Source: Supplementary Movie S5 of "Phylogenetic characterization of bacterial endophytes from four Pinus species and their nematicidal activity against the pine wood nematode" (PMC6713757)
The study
The authors isolate bacteria living inside the needles, stems and roots of four Pinus species in Korea, identify them by 16S rDNA, and test ethyl acetate crude extracts of their cultures in vitro on eggs, L3/L4 juveniles and adults of the pine wood nematode, Bursaphelenchus xylophilus.

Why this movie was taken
It belongs to the egg-hatching test. Eggs (about 100 per test, in water) were given crude extract of Bacillus sp. (isolate EB 93) at 1,000 ppm; the supplement describes them after 24 h. Companion movies show eggs in water, in solvent (3% DMSO in methanol), in abamectin (a commercial nematicide) and in extract of another bacterium. Single greyscale microscope view with no fluorescent marker described. The printed clock runs from 00:00 s to 00:05 s, apparently a few seconds of real time; this is time within the clip, not time since treatment. Scale bar 100 µm. The paper labels no individual objects in the frames.

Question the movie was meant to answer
After exposure to this extract, what is the state of the eggs, and is there any movement of the embryos inside them?

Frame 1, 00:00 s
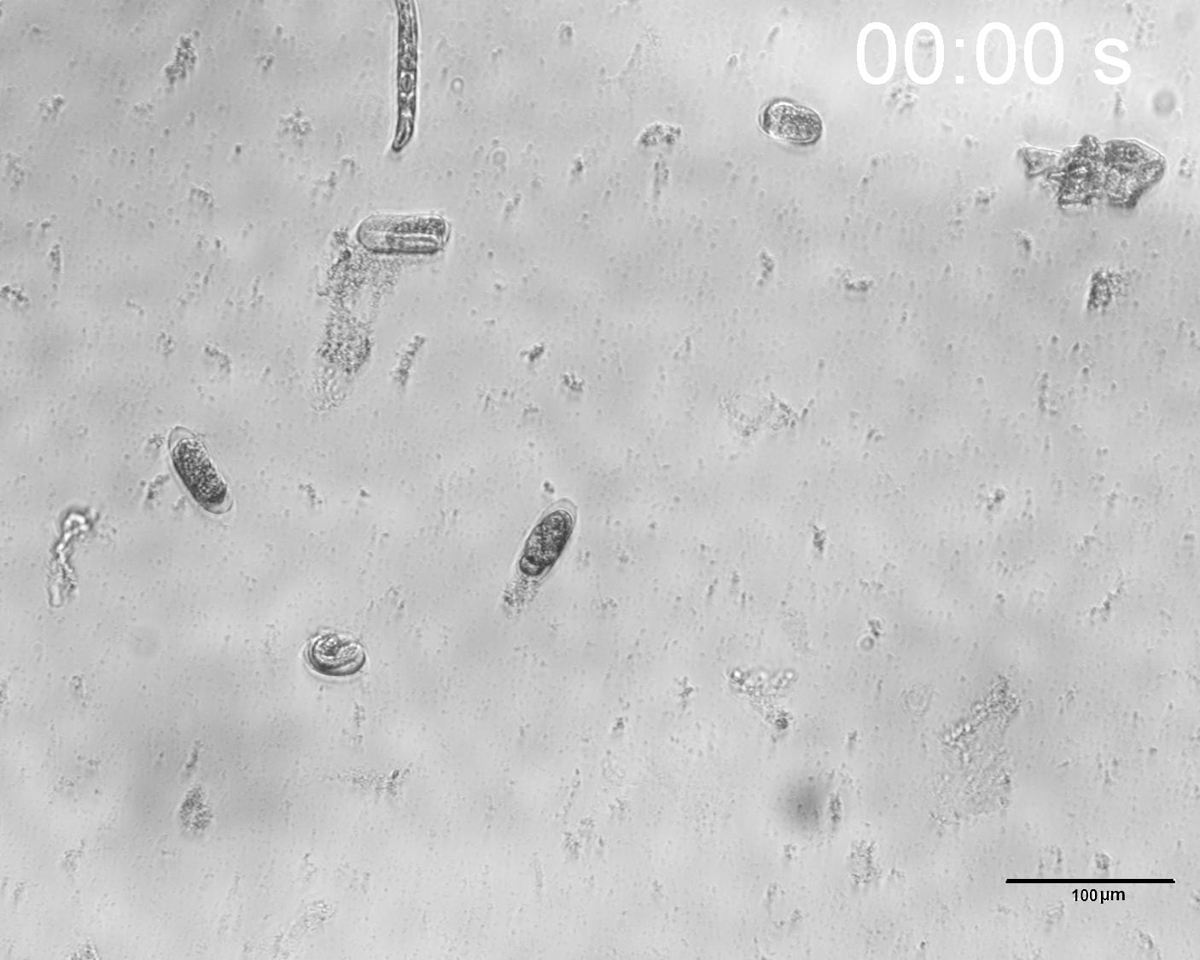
These are eggs of the pine wood nematode, each an embryo sealed in a transparent shell. In nematodes generally, a chitin-containing layer gives the shell strength and a lipid-rich inner barrier keeps most solutes out. The embryo cleaves into a granular, yolk-rich mass of cells, then elongates and folds into a worm. Once its muscles work, it twitches and turns; in this species it moults to J2 inside the shell before hatching (PMC2771284). The test is whether the Bacillus extract stops this course, with movement as the readout of live muscle and, in older embryos, nerve.

The eggs had reached different stages. Two hold worm-shaped embryos: one is coiled in a short, rounded shell, the other appears folded lengthwise in a shell of about 56 by 24 µm, the usual size for this species (PMC2771284). Three others hold granular contents with no clear worm form. In two of these the dark mass stands away from the shell at the poles, which could mean shrinkage after the permeability barrier failed, but early embryos also normally leave polar space. The third has a shallow notch in one side that might be the start of folding. It and the coiled embryo lie in shells only about 38 µm long; tilt alone does not easily explain this, as they are also slightly wide, so atypical eggs or another nematode cannot be excluded.

The shells mostly keep their outlines. Granular material clings to two eggs, but similar material clings to eggs in the water control, so it need be neither leaked contents nor extract. The tapered end of a worm lies outside any shell. One frame cannot separate paralysis or death from a pause, so the two worm-stage embryos are the ones to watch.

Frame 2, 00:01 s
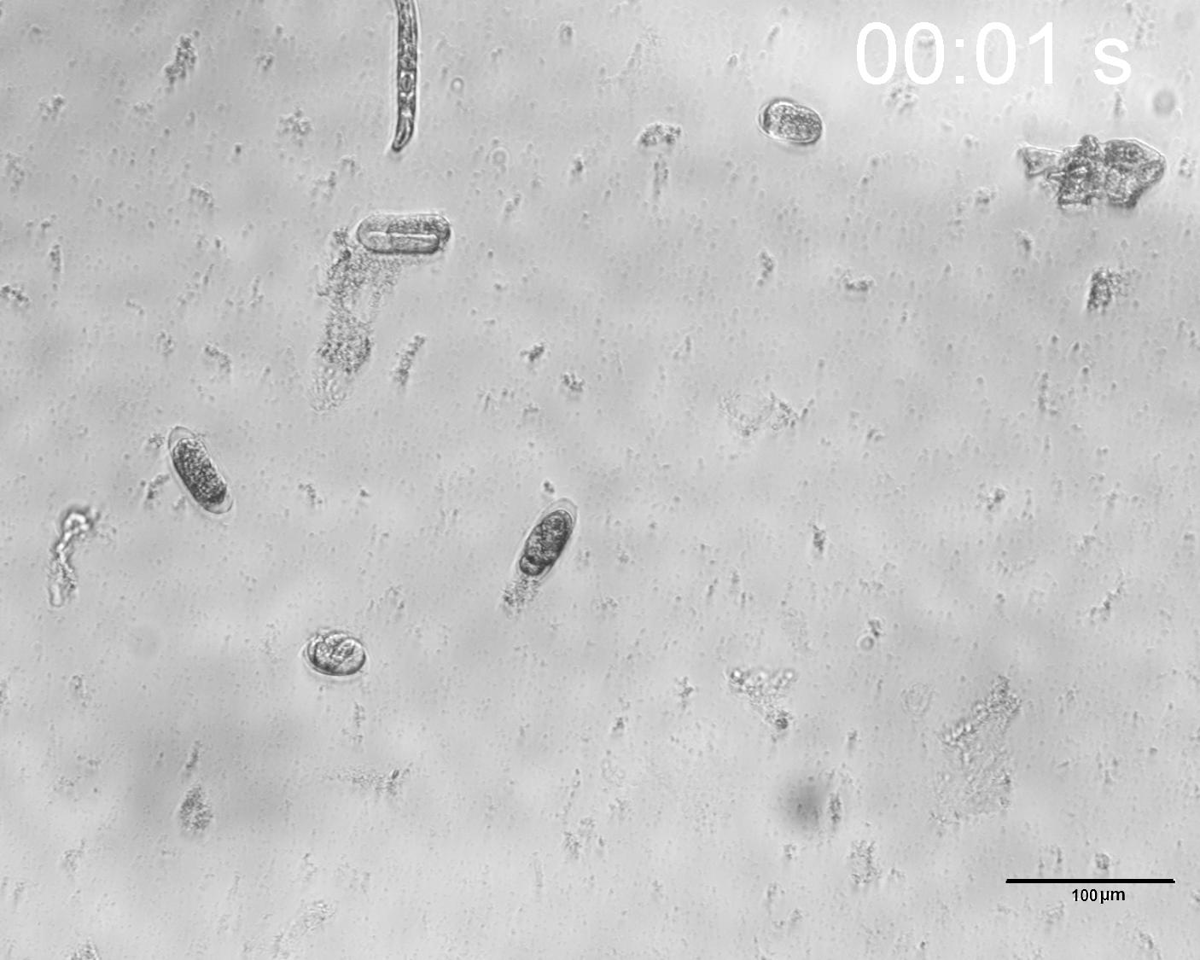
Both worm-stage embryos are moving inside their shells, so their muscles still contract after exposure to the extract. Within about a second the coiled embryo rearranges its loops, and the folded one shifts the line between its two limbs and changes the fit of its body at one end of the shell. The shells, neighbouring eggs and surrounding particles stay in place, so flow or a stage shift is an unlikely cause.

In other nematodes, opposed dorsal and ventral body-wall muscles bend a pressurised body, and later embryos control this through motor neurons. A similar mechanism probably slides these worms along themselves within their rigid shells. These two, at least, are neither dead nor fully paralysed, though hatching could still be delayed.

The three granular eggs do not change, but embryos too young to have working muscle would also be still, so their viability remains open. The exposed worm tip is motionless over this interval.

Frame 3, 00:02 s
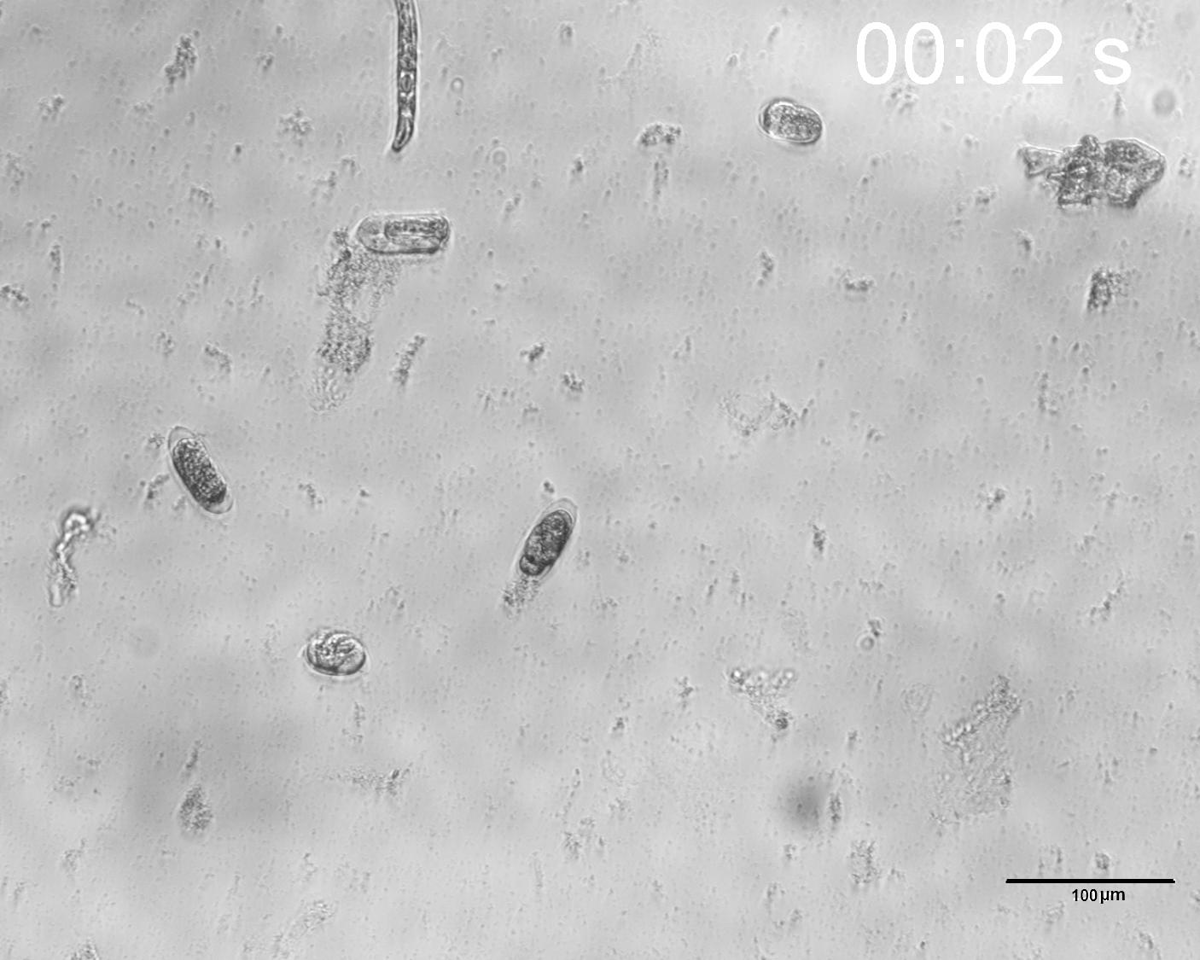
Both worm-stage embryos keep moving, so the earlier shift was not a single twitch. Their muscles are still being activated and still have energy to contract. In the folded embryo, the long clear gap between the two limbs shortens and becomes less distinct, and a curved edge now separates a pale region at one pole from the dark, granular part of the body. The worm has probably slid or rolled along its own length, bringing a different stretch of body into view. The dark granules are probably gut reserves, and the pale part may be the head or tail end. The coiled embryo again rearranges its loops without moving its shell.

This vigour makes it unlikely that the granular material beside the folded egg leaked from that embryo. Similar material clings to eggs with vigorously moving embryos in the water control, so debris carried over with the eggs fits better than leakage or precipitated extract. The shell still confines the worm, and no hatching is seen.

The three granular eggs and the exposed worm tip remain still, which adds nothing about their viability.

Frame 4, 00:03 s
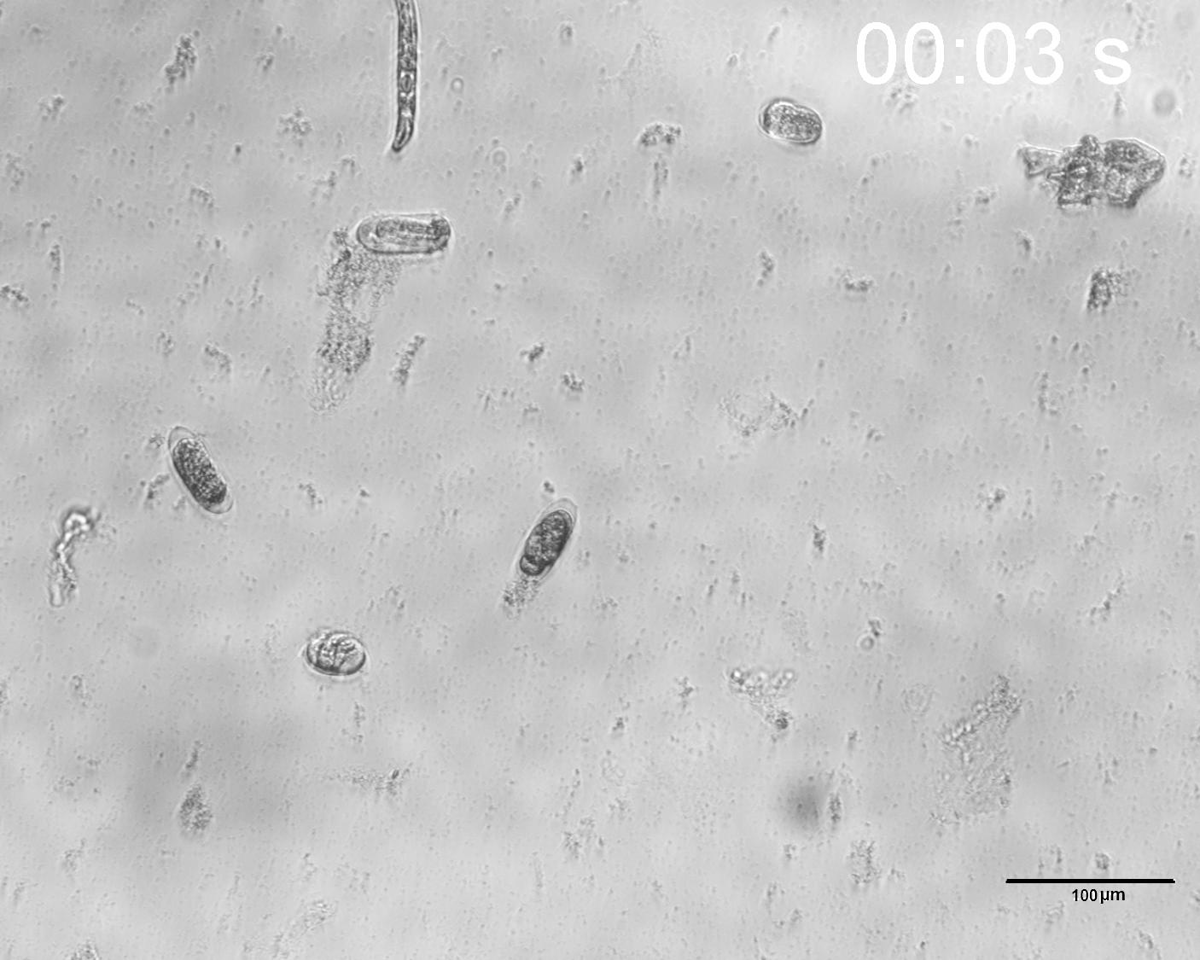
The folded embryo is still working against its shell, while the coiled embryo almost pauses. In the folded one, the edge of the granular body advances about 4 µm toward the pale pole. The clear gap between the limbs stays broken, with only a short bright notch near that pole, so the worm still lies partly rolled or crossed over itself. At the opposite pole dark material shifts from one corner to the other, probably as the bend of the body turns there. This looks like the worm sliding and turning within its shell, probably driven by alternating contraction of opposed muscles; the edge moves one way over this second, so no reversal is shown.

The coiled embryo changes its loops only slightly, far less than in the seconds before. Such a brief lull need not be paralysis: an embryo in the water control has a similarly quiet second, and in C. elegans late embryos alternate movement with pauses (PMC9448323). Neither shell visibly opens, and movement alone does not show that hatching is imminent: in nematodes generally, escape also involves changes in the shell, and in some species the stylet.

The three granular eggs and the exposed worm tip remain unchanged.

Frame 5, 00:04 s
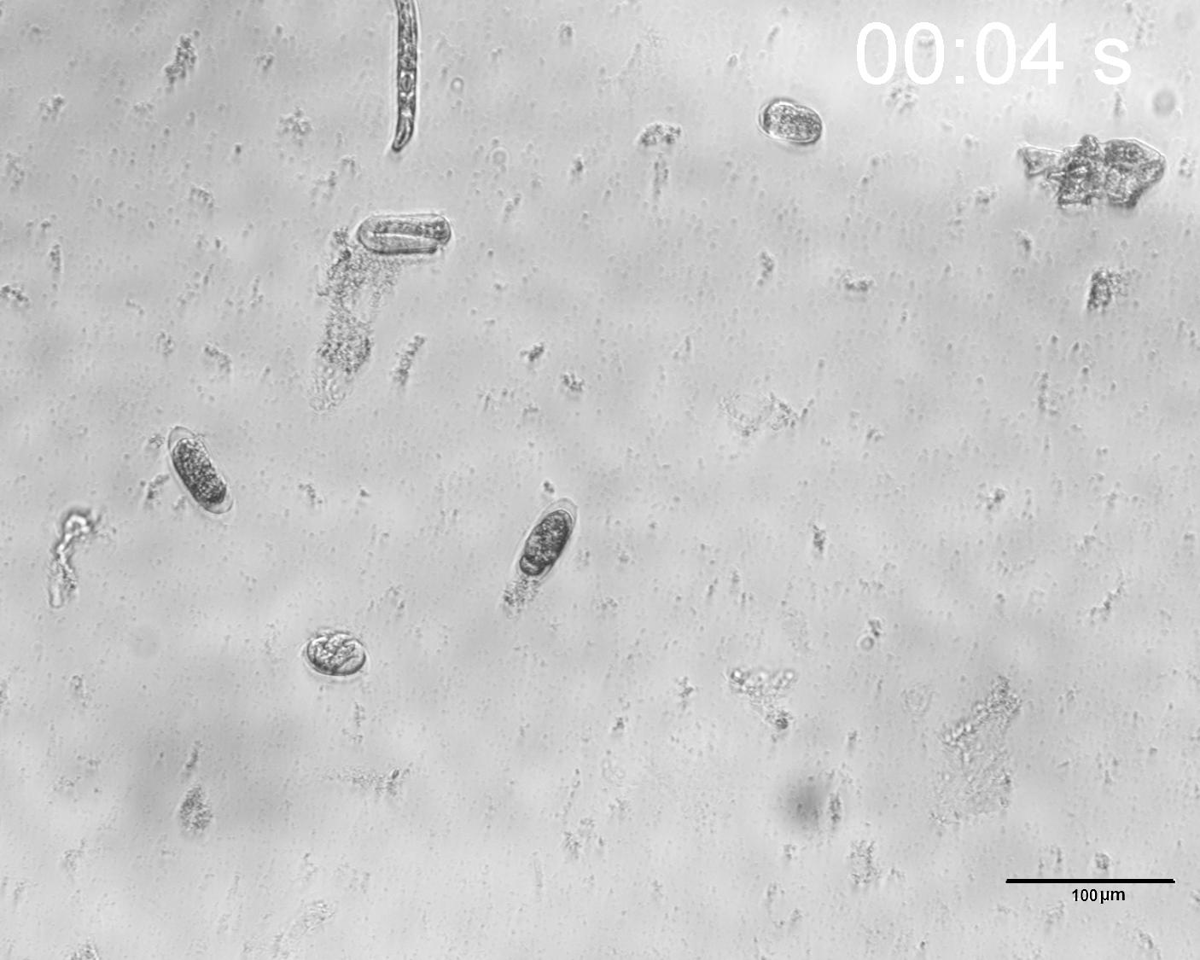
The folded embryo has turned again inside its shell, so its muscles are still reshaping the whole body after several seconds of activity. Its two limbs now lie side by side, and the clear gap between them, broken for the last two seconds, reopens as one sharp line about 38 µm long. This return shows that the worm can undo a posture and is not simply creeping one way. One limb carries most of the dark granules, while the other is mainly pale, with a dark patch near one pole. The worm has probably rolled about its long axis as well as slid. If the granules mark the gut, the pale stretch could be the pharyngeal region, which in nematodes generally holds little stored reserve.

The coiled embryo ends its brief lull: steep creases between its loops have given way to oblique ones, while its shell stays put.

The extract may not be reaching these embryos in effective amounts through the shell's lipid barrier, or may not block nerve and muscle at this dose; the movie cannot separate these. One worm-stage embryo also moves strongly in the abamectin companion movie, so movement inside the shell does not by itself show that a treatment is harmless.

Neither shell opens, and the granular eggs and exposed worm remain still.

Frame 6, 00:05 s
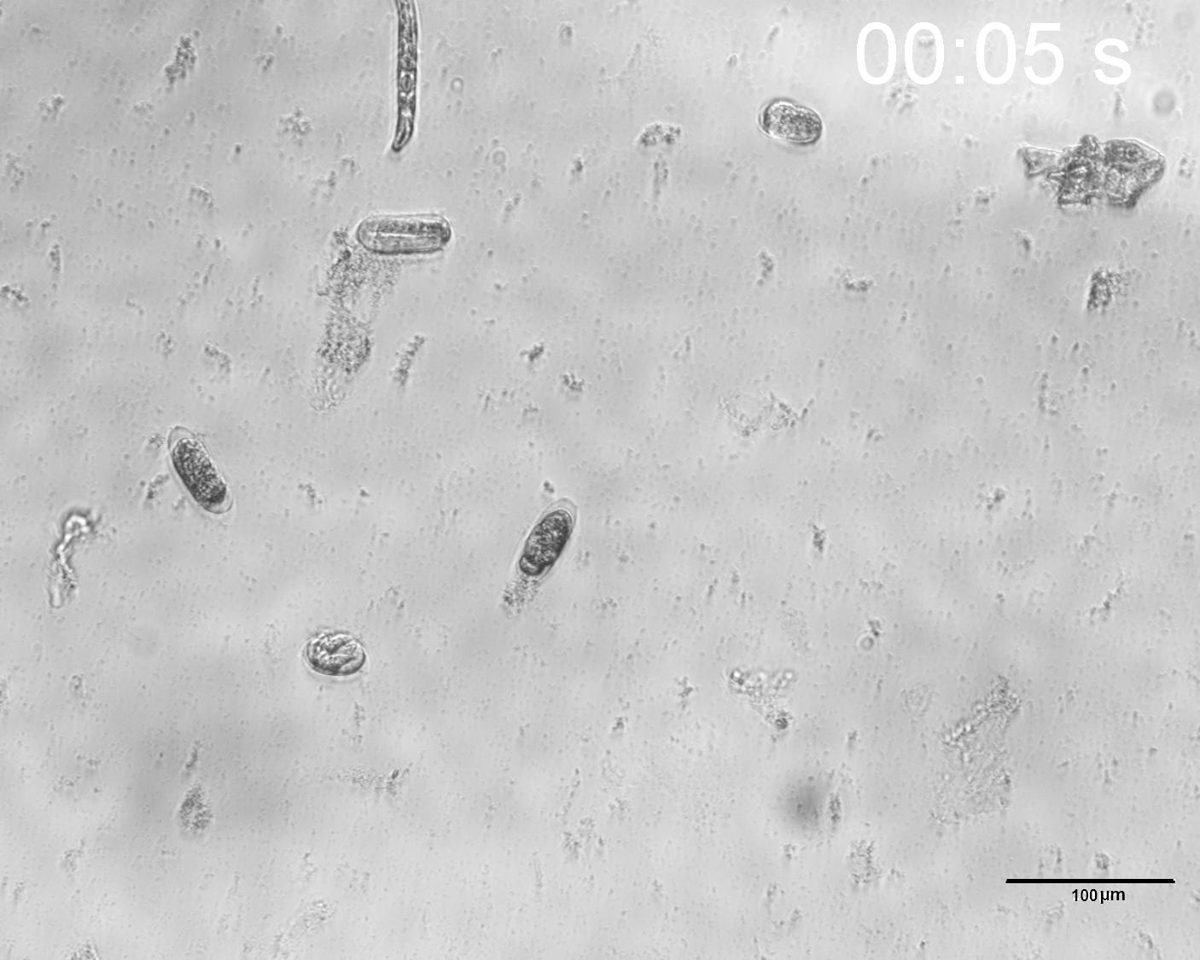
Both worm-stage embryos are still changing posture, so neither has stopped working its muscles after five seconds. In the folded embryo, the clear gap between the limbs becomes shorter, narrower and straighter. The pole where the paler limb had stopped short, beside a dark patch, is now filled by a smooth, dark-edged curve of body. The worm has probably slid or rolled so that its bend presses into that end. The coiled embryo's loops cross at new angles within an unmoved shell.

For these two, the extract has not abolished movement. Four worm-stage embryos in the water-control movie rearrange somewhat faster on average, but the ranges overlap and two embryos are too few to call this slowing. Being unhatched does not mean being dead: at 25 °C this species hatches about 25 h after laying (PMC2771284), so they may be delayed or simply not yet due.

The three granular eggs have not moved. In the same timetable the first-stage juvenile has formed in the egg by 17 h, so if these really had spent 24 h in extract under similar conditions, a missing worm would suggest delay or arrest. The clip does not show its time since treatment, and continued cleavage or later hatching would be the test. The exposed worm tip also stays still, but five seconds cannot distinguish death from rest or paralysis.

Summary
Pine wood nematode embryos develop inside a shell until they become worms with working muscle. Movement then shows that muscle, and probably nerve, is alive. Here, two of five eggs hold worm-shaped embryos, and both move. From 00:00 to 00:01 s, the coiled embryo rearranges its loops and the folded one shifts its limbs. The folded embryo's long gap breaks up at 00:02 s and is still broken at 00:03 s, while its granular body slides about 4 µm toward the pale pole. The gap reopens at 00:04 s, so the worm can roll or slide back, and by 00:05 s its body fills the pole where the paler limb had stopped short. The coiled embryo nearly pauses between 00:02 and 00:03 s, then moves again. Both still move in the final frame, whose clock reads 00:06 s. Opposed body-wall muscles, as known from other nematodes, probably drive this against the confining shells. The shells and surrounding particles stay put, so the embryos themselves are moving. No egg hatches. Three eggs with granular contents, and a worm tip outside any shell, show no movement.

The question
The movie answers partly. It clearly shows embryos moving: comparing 00:00 with 00:01 s is enough for both worm-stage embryos. These two are unhatched but alive, inside shells that look intact. The supplement says that movement of active embryos was arrested after 24 h, with hatching down to 64%; that description does not fit these two. The other three eggs are still in every frame and contain no clear worm, so stillness cannot separate young, arrested and dead embryos. In the companion movies, all four eggs in water and both in solvent hold moving worms; in abamectin one of three moves, and in Stenotrophomonas extract none of three does. Movement here overlaps the slower end of the water range. Even so, one small field per treatment cannot show a reduced or delayed hatch. The clip also does not show its time since treatment: the water movie still has unhatched eggs, although its caption reports complete hatching at 24 h.

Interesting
First, the still granular embryos may be developmentally arrested while older embryos resist the extract, or simply younger. In this species at 25 °C a first-stage juvenile has formed by 17 h and hatching comes at about 25 h (PMC2771284), and still, granular eggs also appear in the abamectin and Stenotrophomonas movies but not in water or solvent. This favours arrest, but only moderately, since fields were chosen and exposure time is unverified. Exposing eggs synchronised at known stages, washing them, and following cleavage and hatching would test this.

Second, in two granular eggs the dark mass stands away from the shell poles, and one has a rounded body at one end. This could be normal cleavage with polar space, or shrinkage after the permeability barrier failed. I favour neither strongly. A dye that intact eggshells exclude, with time-lapse and a solvent control, would separate them.

Third, the coiled embryo and one granular egg have shells about 38 µm long, against the 55–60 µm reported for this species (PMC2771284). They could be tilted or atypical eggs, or another nematode; confidence is low. Refocusing through the eggs, and sequencing single eggs, would tell.

